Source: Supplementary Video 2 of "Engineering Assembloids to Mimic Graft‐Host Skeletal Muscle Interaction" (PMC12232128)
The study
The authors grow human iPSC-derived neuromuscular organoids (NMOs), containing neural and muscle cells, on decellularized mouse diaphragm pre-seeded with human muscle progenitor cells (rSkM). The resulting NMO-rSkM assembloids model how a recipient's neuromuscular system interacts with a muscle graft.

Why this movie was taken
It tests the response of day 35 NMO-rSkM to glutamate, used to stimulate motor neurons rather than muscle directly. The legend describes an untreated sample and one treated for 12 h with α-bungarotoxin, which blocks acetylcholine receptors on muscle. Green is the calcium dye Fluo-4 (brighter when calcium rises); the NMOs carry no GFP. Whole-mount stereomicroscope imaging, acquired at 5 fps, shown at 40 fps; scale bar 1 mm. The first frame is labelled "Glu 10 uM" and the last has no label; both are single panels of apparently the same field. Unsure: whether both conditions appear in this file, and when glutamate is added. The legend also says ACh in one place, but its title and the frame label say glutamate.

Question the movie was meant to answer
Does tissue movement or Fluo-4 signal change around glutamate addition, and if so where and when?

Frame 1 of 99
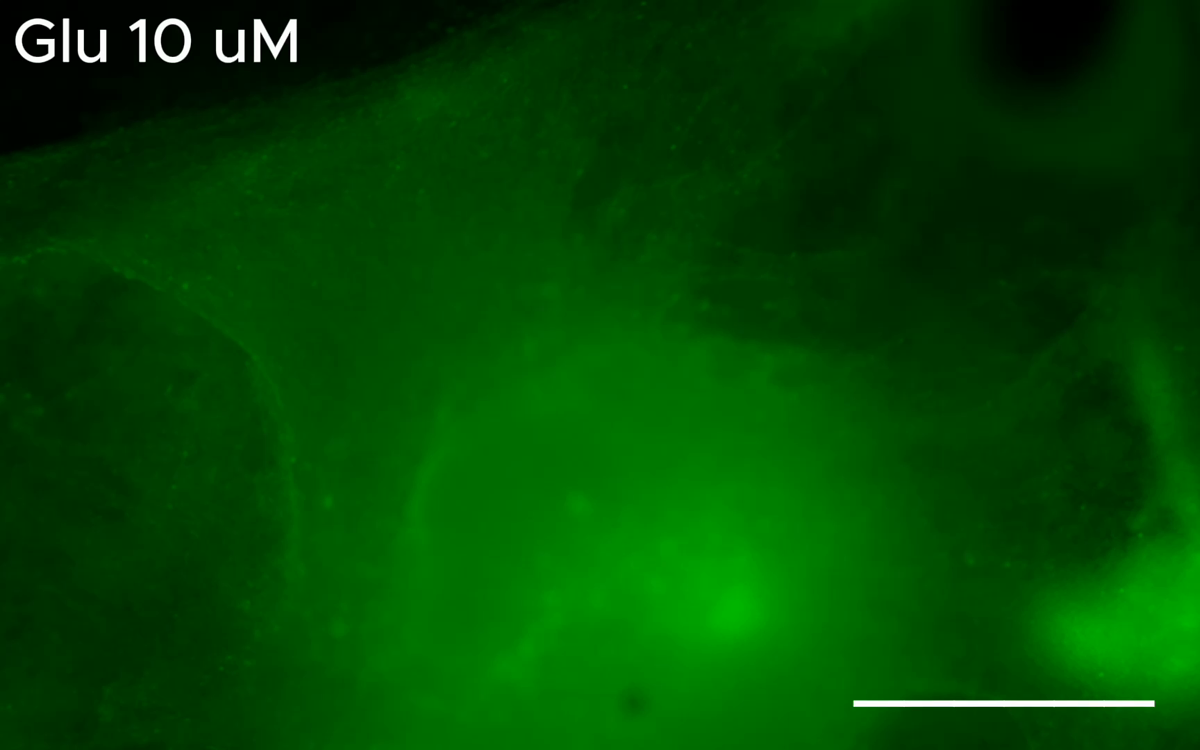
This assembloid joins human neuromuscular organoids, which contain neurons and muscle cells, to a decellularized diaphragm repopulated with human muscle progenitors. The thick, rounded mass near the centre and the compact one at its flank are probably organoid tissue, while the thinner sheet with fine strands and curved, taut-looking edges is probably the muscle graft and cells that have spread over it. Fluo-4 enters all cell types, so it cannot confirm these identities.

Glutamate tests the circuit from its neural end. In motor neurons generally, it opens ionotropic receptors and triggers firing; axon terminals then release acetylcholine, which opens nicotinic receptors on muscle. The depolarized fibres release calcium from the sarcoplasmic reticulum and shorten. α-Bungarotoxin blocks the muscle receptors, so it should spare the neurons' calcium response but prevent nerve-driven contraction. Movement would therefore be the stronger sign of transmission, since Fluo-4 can also rise in neurons alone.

Both masses already carry strong Fluo-4 signal and the sheet is dim, but this partly reflects thickness and out-of-focus light, so it does not show that the organoids are more active. One frame cannot tell rest from contraction. The label names 10 µM glutamate, yet whether it has reached the tissue, or whether toxin is present, remains unknown.

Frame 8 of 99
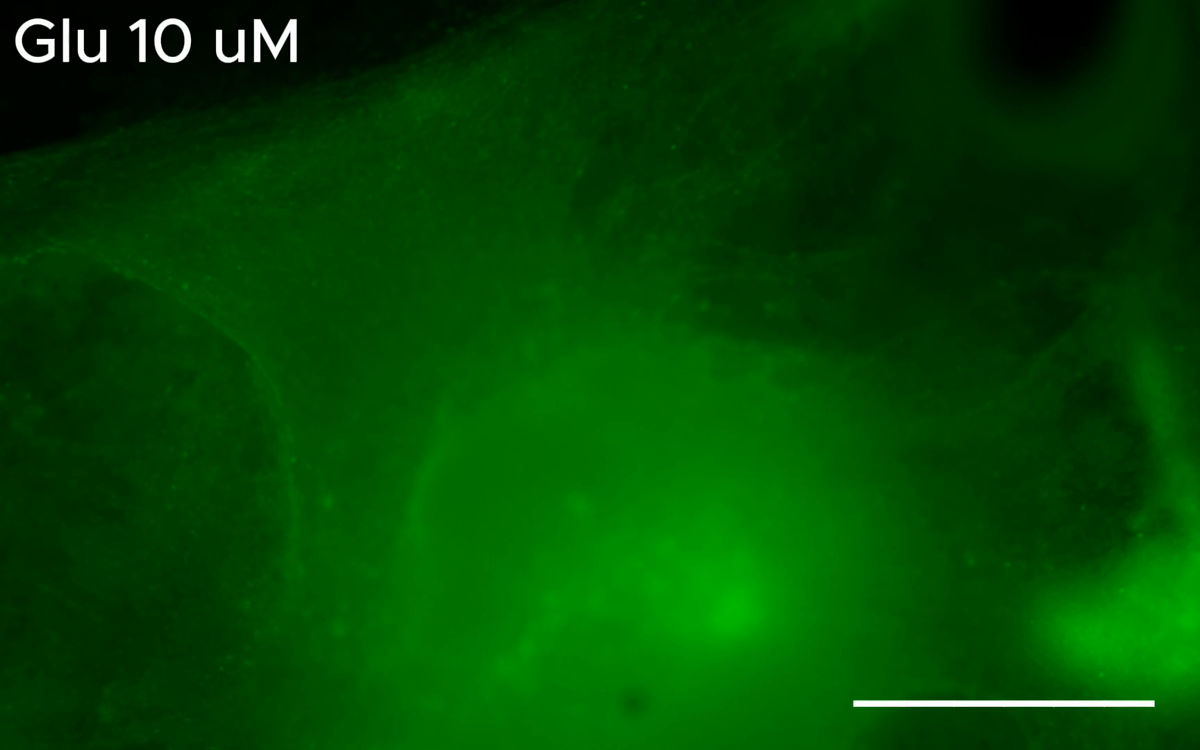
The assembloid stays mechanically quiet: its organoid masses, the taut curved edges and the fine strands of the sheet between them all hold their positions, so no muscle visibly shortens or pulls on the tissue. Fluo-4 signal is also steady in both masses and in the sheet, with no flash or spreading wave beyond slight frame-to-frame flicker.

If each movie frame is one acquired image, this covers about 1.4 s, long enough to catch a coordinated twitch, since calcium release and shortening in skeletal muscle typically play out over tenths of a second to a second. The stillness therefore suggests that no large, synchronized contraction occurred, although small calcium transients in single neurons or fibres could be lost in the out-of-focus glow of thick tissue.

Glutamate may not yet have arrived, the circuit may not have responded, or toxin may be blocking transmission; these frames cannot separate them, but they do provide a resting baseline for later movement.

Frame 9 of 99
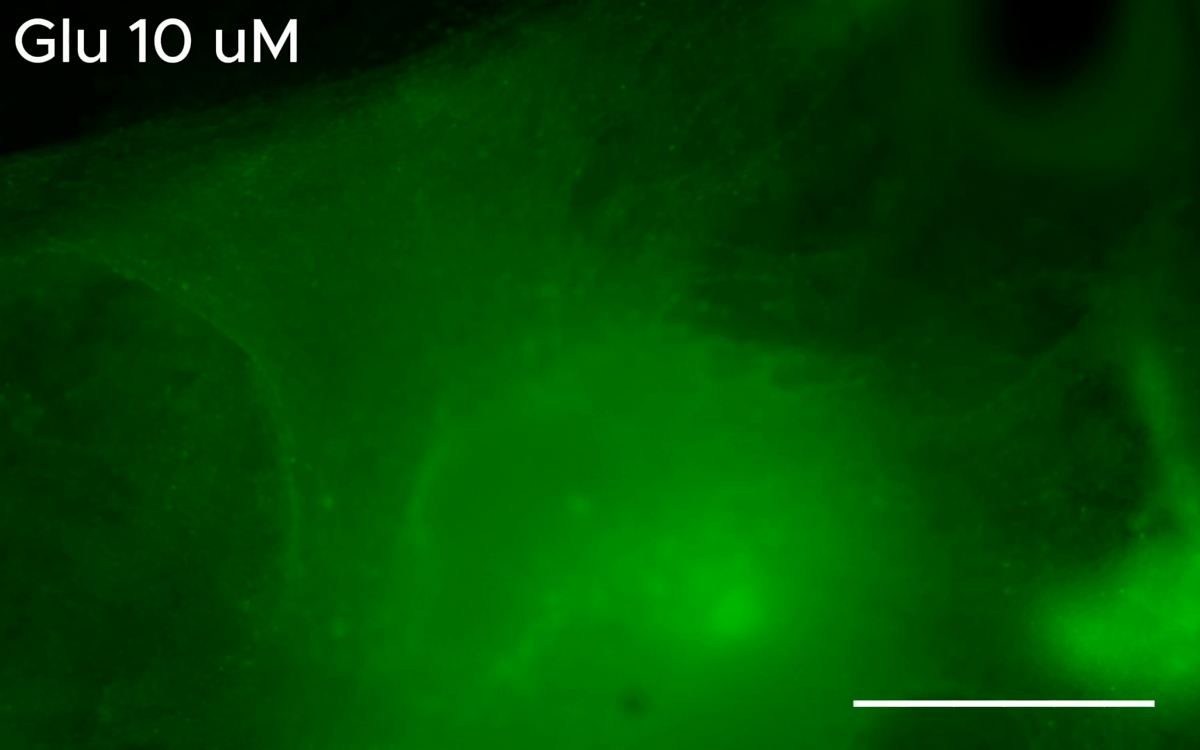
The assembloid activates and probably contracts here. Calcium rises together in two places: a patch of the sheet above the central organoid mass, where Fluo-4 gains about 5%, and that mass's shoulder and flank, where it gains 6% or more and short strands stand out. The sheet beyond the graft's curved edge stays level and the flanking mass gains only about 1%, so illumination did not simply change.

In the same frame the tissue shifts unevenly. Both sides of the brightening patch move toward it by roughly 5–8 µm, and the thin edge beside the flanking mass draws about 6–7 µm back from the adjoining gap, while much of the remaining sheet moves only about 2 µm. Convergence on an active patch suggests muscle shortening, driven by calcium released from the sarcoplasmic reticulum. Fluid disturbed by adding the drug could also nudge the sheet, though it would not readily explain inward movement from both sides.

Both changes appear within one frame, about 0.2 s if frames map to acquisitions, too coarse to show calcium leading movement. The elongated shapes could be myofibres or neurite bundles. Motor neurons excited by glutamate could drive this, but spontaneous activity could look the same.

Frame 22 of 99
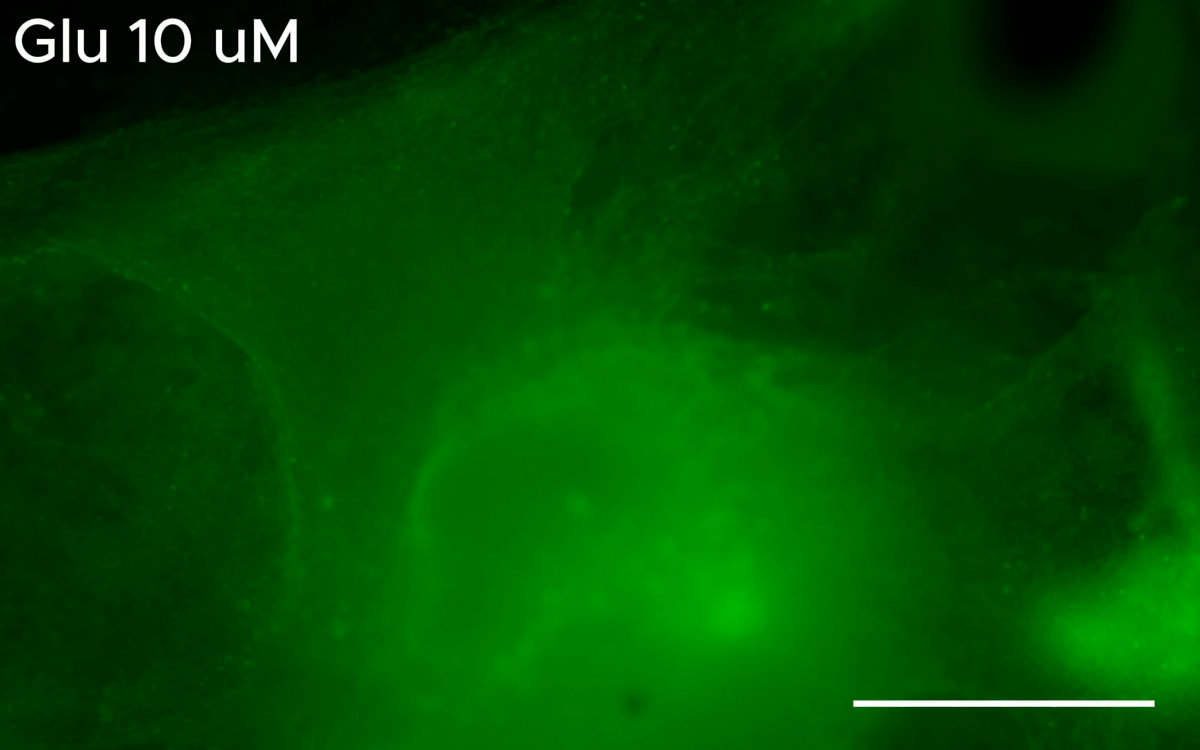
Activation passes to the crown of the central organoid mass while the first sites recover. Calcium in the upper sheet patch has lost half its rise by about frame 12, and the mass's flank peaks near frames 11–12 and has lost half by frame 17. Cells along the crown instead climb for about 13 frames, gaining 10–15% in Fluo-4 and cresting near frame 22 as a curved band that reaches the far rim. Spots in the adjacent sheet brighten too, and the core barely responds.

At 5 fps the sheet recovers within about 0.6 s, as a brief muscle activation might, whereas the crown takes about 2.6 s to peak. Asynchronous firing, spread from cell to cell or slow release from stores fits the crown better than one twitch. In other systems glutamate can drive both fast and slow signals, through ionotropic and metabotropic receptors.

The crown may therefore hold neurons, glia or slowly recruited muscle, distinct from the fast sheet. The edge beside the flanking mass keeps its displacement of about 6–7 µm, so the tissue does not relax as calcium falls in the sheet; a maintained contraction or a passive resettling could explain this.

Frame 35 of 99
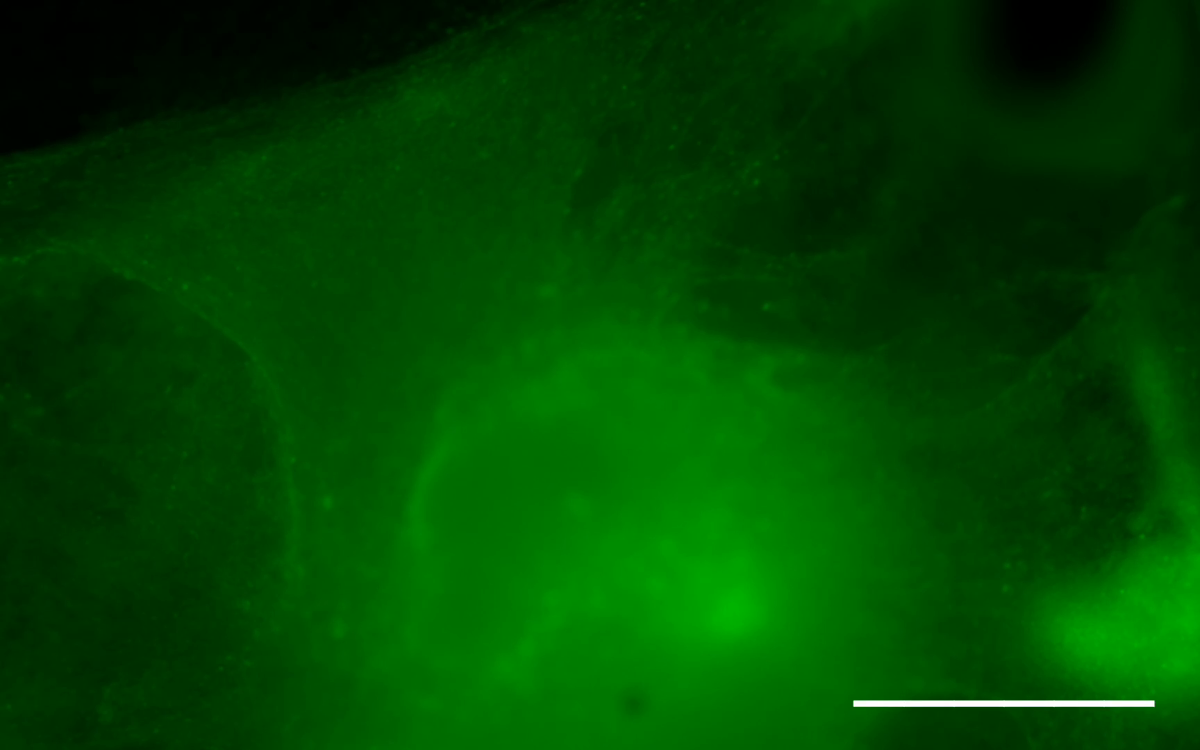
Cells along the crown of the central organoid mass are clearing part of their raised calcium. Their Fluo-4 gain slips from about 12% to 8%, the flank is close to its starting level, and the bright core and flanking mass fade only slightly, as bleaching might make them. The fall is spread over about 2.6 s at 5 fps. Pumps returning calcium to the endoplasmic or sarcoplasmic reticulum, plus export across the plasma membrane, could produce such a decline as firing wanes across many unsynchronized cells. The crown falls faster than the core and the remote sheet, so bleaching alone does not account for it.

The tissue makes no further clear movement. The edge beside the flanking mass stays where the onset left it, about 6–7 µm from its resting place, although calcium in the fast sheet patch has largely recovered. If the onset movement was a contraction, the sheet has not yet relaxed; if it was a nudge from added fluid, a lasting offset is expected. The glutamate label disappears midway without any abrupt tissue response, so its end marks no change in the drug's effect.

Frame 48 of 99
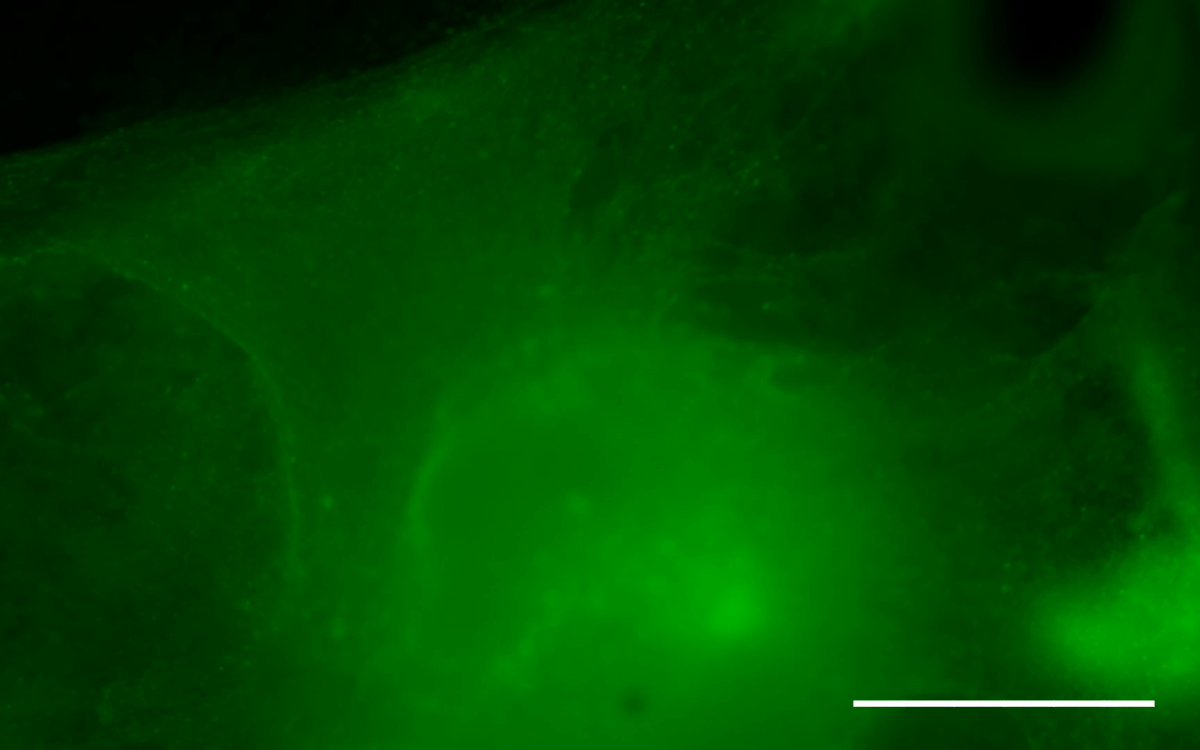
Cells along the crown of the central organoid mass continue to lower their calcium, with no sign of a second activation. Their Fluo-4 gain falls from about 8% to 4–5%, and the band blends into the surrounding glow, while the bright core and the flanking mass fade only slightly.

The decline has now lasted about 5 s at 5 fps, after a rise of about 2.6 s in the same cells. Fluo-4 releases calcium within milliseconds to tens of milliseconds, so the dye itself should not set this slow pace. Firing that dwindles across many cells, or slow clearance in neurons or glia, fits better than one synchronized muscle twitch, whose calcium is normally resequestered much sooner. The sheet patch and the flank, which recovered far earlier, come closer to a muscle time course.

The graft's curved edges, the strands and the gap beside the crown show no delayed contraction. The edge beside the flanking mass also does not return to its resting place, so any shortening at the onset has not visibly relaxed.

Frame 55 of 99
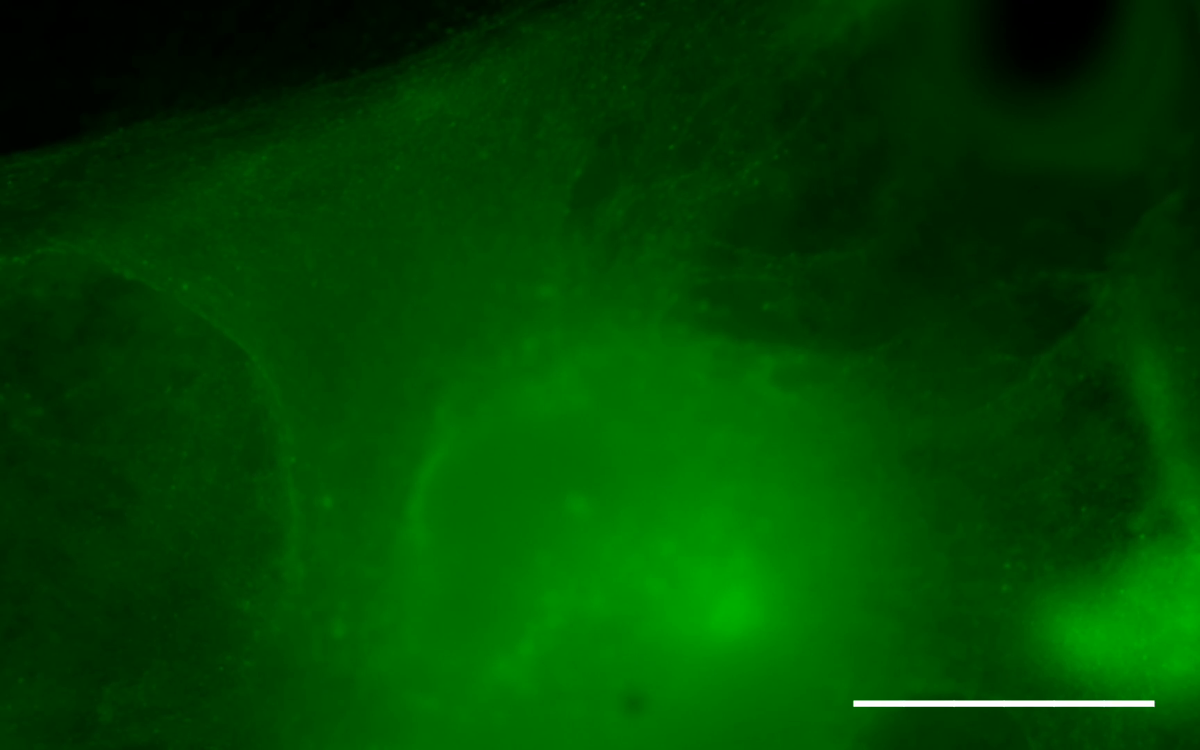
The assembloid has no new coordinated activation over this interval, about 1.4 s at 5 fps. Cells along the crown of the central organoid mass are still slowly lowering their calcium: Fluo-4 loses a little over 1%, somewhat more than the core or remote sheet, and remains about 3% above its resting level. Clearance is therefore slower but unfinished, so residual firing or leak from stores may still be supplying calcium.

A faint patch also slides from the crown outward across the strands. It crosses roughly 60 µm per frame, about 0.3 mm/s, which is faster than the slow calcium waves typical of glia. A loose cell drifting above the focal plane is therefore a likelier cause.

No second burst follows. If glutamate is still present, desensitizing receptors or inhibitory neurons could be holding the network down, but a pause this short could also be the gap between spontaneous bursts. The graft's curved edges stay in place, and the edge beside the flanking mass keeps the small displacement it took at the onset, with neither a new contraction nor a return to rest.

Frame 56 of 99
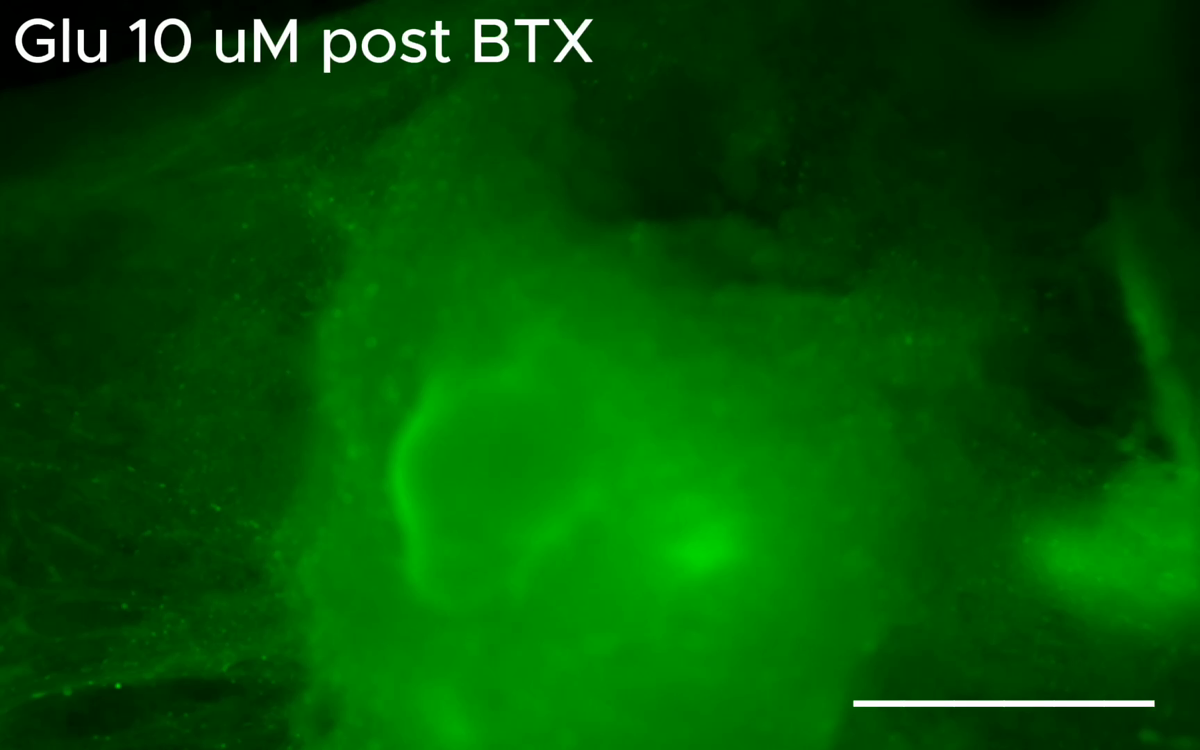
The assembloid is now in its toxin-treated state: the recording cuts to "Glu 10 uM post BTX", so this change is not a contraction or a calcium jump. The rimmed central mass, its bright core and the flanking mass with its strap-like band all recur, so this is probably the same assembloid after about 12 h in α-bungarotoxin. The graft's curved edge is no longer evident, and the central tissue has a more distinct border. Cell traction could have remodelled the sheet, but handling or refocusing could too. The stronger Fluo-4 signal cannot be read as higher calcium, since dye loading and exposure may differ.

α-Bungarotoxin binds muscle acetylcholine receptors almost irreversibly, so glutamate should still excite neurons while fibres stay uncoupled from them. In a related human neuromuscular culture, the receptor blocker curare abolished muscle calcium activity but spared neuronal firing [PMC10730704]. The earlier segment, presumably untreated, combined a broad calcium rise with a small tissue shift. If acetylcholine drove them, both should now be lost, while calcium signals in neurons persist.

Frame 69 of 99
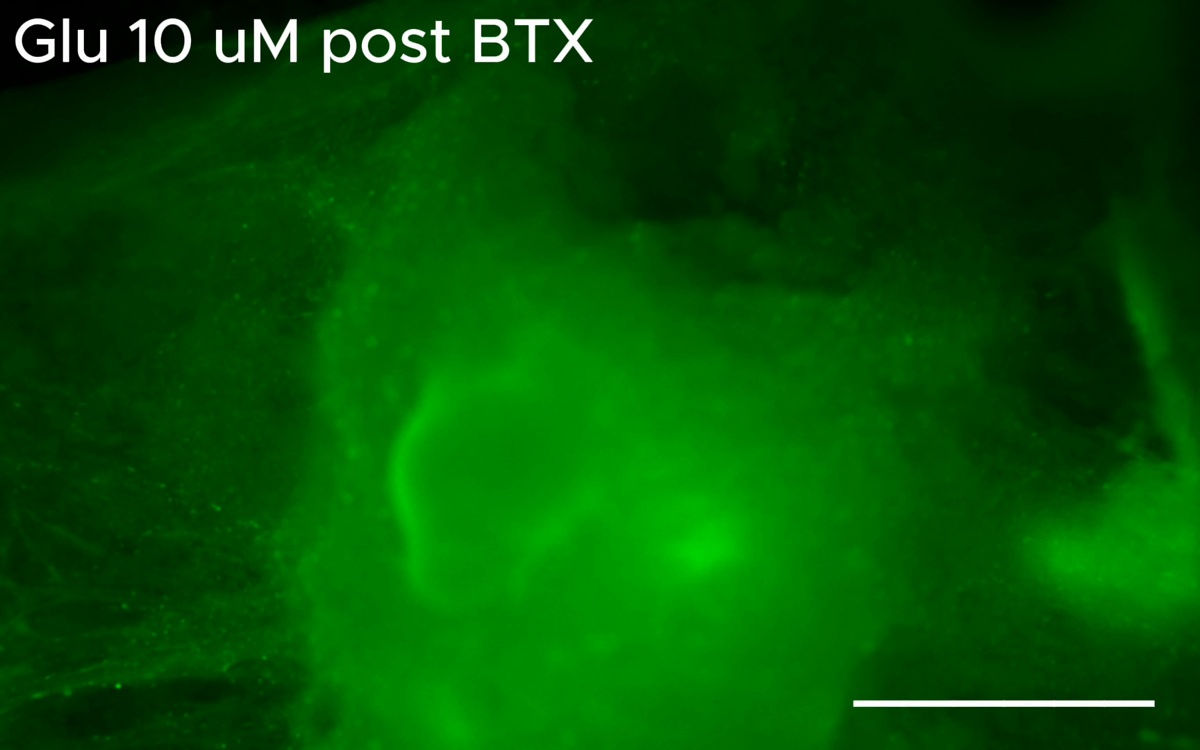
Individual cell processes remain active in the toxin-treated assembloid, but the tissue as a whole stays still. About 0.8 s after the cut, at frame 60, many fine strands in the sheet beside the central mass brighten together by roughly 1% on average, and most fade within two or three frames. Near frame 68 one thin process then lights along several hundred micrometres and is still bright at frame 69.

The central mass, the flanking mass and their borders hold position to within about 1–2 µm, apart from less certain readings in the blurred core, so no muscle visibly shortens. Fluo-4 shows no broad rise like the one that reached the flank and crown in the untreated segment within a similar time.

Thin, elongated calcium signals without movement could be neurites firing while their muscle is blocked. Uncoupled myofibres, muscle progenitors or glia could look similar, since Fluo-4 labels them all. The faint shared rise at frame 60 might be a glutamate response, but its timing relative to the drug is unmarked. If the untreated rise was muscle driven by acetylcholine, receptor block would explain its loss; α-bungarotoxin also blocks α7 nicotinic receptors on neurons [PMC8732759].

